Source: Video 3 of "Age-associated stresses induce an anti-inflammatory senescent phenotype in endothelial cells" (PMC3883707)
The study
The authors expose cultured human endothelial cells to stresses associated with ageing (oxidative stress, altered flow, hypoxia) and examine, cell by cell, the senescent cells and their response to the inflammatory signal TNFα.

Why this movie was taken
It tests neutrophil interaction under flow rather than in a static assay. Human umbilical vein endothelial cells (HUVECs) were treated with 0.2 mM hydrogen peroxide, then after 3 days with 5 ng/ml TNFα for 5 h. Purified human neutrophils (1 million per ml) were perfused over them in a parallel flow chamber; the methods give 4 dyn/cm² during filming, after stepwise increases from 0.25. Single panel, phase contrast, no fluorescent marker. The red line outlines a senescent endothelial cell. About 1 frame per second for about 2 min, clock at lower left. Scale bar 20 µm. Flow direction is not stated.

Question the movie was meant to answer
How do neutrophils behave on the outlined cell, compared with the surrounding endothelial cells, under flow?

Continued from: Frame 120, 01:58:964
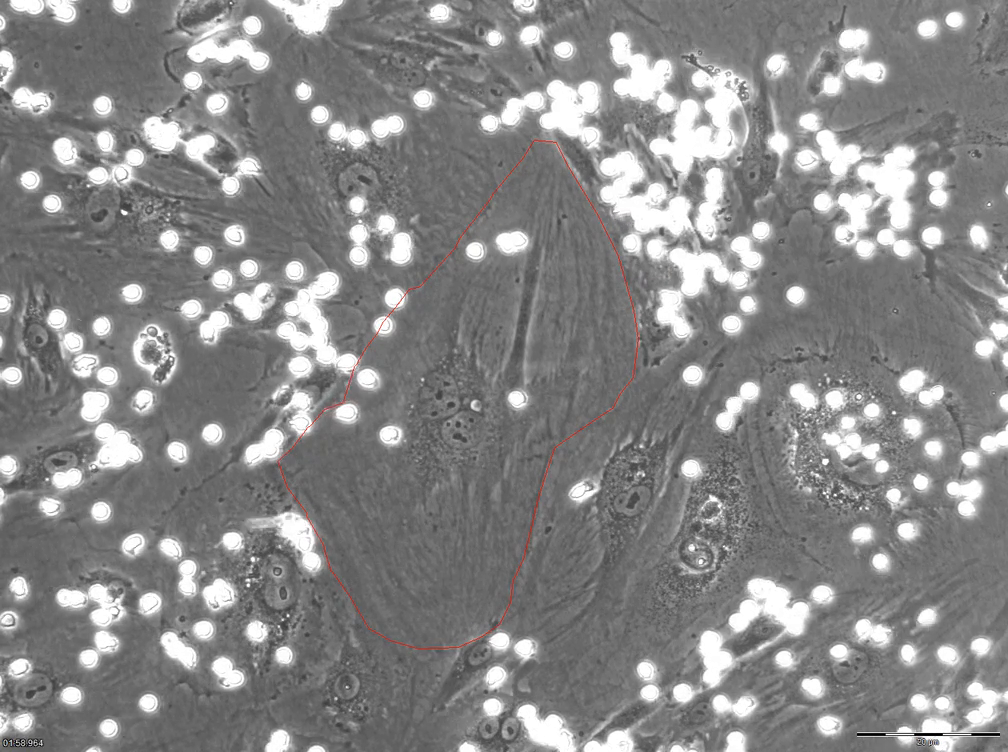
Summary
TNFα-inflamed endothelium generally catches flowing neutrophils with selectins, then chemokine-activated integrins stop them on ICAM-1. At 00:00 many neutrophils already cover the neighbouring endothelium, while the outlined, probably senescent, cell holds an arrested pair and two others on its interior, plus a few at its rim. It fills about 13% of the field but carries only 2–3% of the neutrophils. From 00:05 neutrophils roll over the neighbours, mostly well below one diameter per second. They reach the outlined cell's upstream rim, where they slow or bunch up. From 00:09 visitors roll onto its interior. About twenty pass in two minutes, most at roughly two to six diameters per second with slower stretches, and none stays. Many reappear just past the downstream border, where they slow or lodge in the crowd within a second. The change of pace is clearest in those followed at about 01:00–01:10, 01:12–01:22 and 01:47–01:58. Contact with arrested neutrophils delays some visitors, as with the doublet at 01:22. At 01:59 the interior still holds the pair and the other two, so firm adhesion persists but is not added to.

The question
Neutrophils can reach, roll over and remain arrested on the outlined cell, but they cross it faster and are retained less than on much of the surrounding endothelium. The same sparse interior set at 00:00, 00:26, 00:53, 01:22 and 01:59 shows this. So does the slowdown beyond its border: the trackable rollers on the sparsely covered downstream neighbour average 0.4–0.7 diameters per second. The answer is partial: the behaviour is fairly clear, but the cause and its link to senescence are not. Most resident cells adhered before filming, one-second sampling makes fast tracks uncertain, neighbours vary, and this is one outlined cell without a senescence or adhesion-molecule stain. Sparse or short-lived selectin tethers are a guess; scarce ICAM-1 could also speed rolling, since LFA-1 binding to it slows neutrophils (PMC9025114).

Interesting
1. A spread, granular downstream cell stays studded with neutrophils throughout. In a companion recording (Video 4) the outlined cell also carries about a dozen neutrophils while spread cells around it are nearly bare. If these adhesive cells are senescent too, senescent cells differ in adhesiveness. The binding is clear, but their state is unknown. Stain SA-β-gal or p16, E-selectin and ICAM-1 after filming and match them to tracks.

2. The outlined cell's upstream rim, and once its lower edge, hold slow rollers that its interior passes quickly. Adhesion molecules may be patchy, or the neighbouring endothelium and touching neutrophils may help. I am fairly sure of the pattern, but not the cause. Map surface E-selectin, and repeat with dilute neutrophils or reversed flow.

3. Just beyond the downstream border, a resident neutrophil becomes irregular by about 01:22 and elongated (about 1.5 times longer than wide) by 01:52–01:59, while the outlined cell's interior residents stay nearly round. It also shifts about a quarter of a diameter against the flow between 00:53 and 01:22, but so does one resident on the outlined cell before 00:53, so only the shape sets it apart. This may be polarisation before crawling, and weaker chemokine activation on the outlined cell is one possibility. In other work neutrophils on ICAM-1 migrate with the flow unless Mac-1 is blocked (PMC10651737), so the small shifts are probably not directed crawling. Confidence is low with one neutrophil. Film longer with actin and active-β2-integrin reporters, with and without CXCR2 blockade.

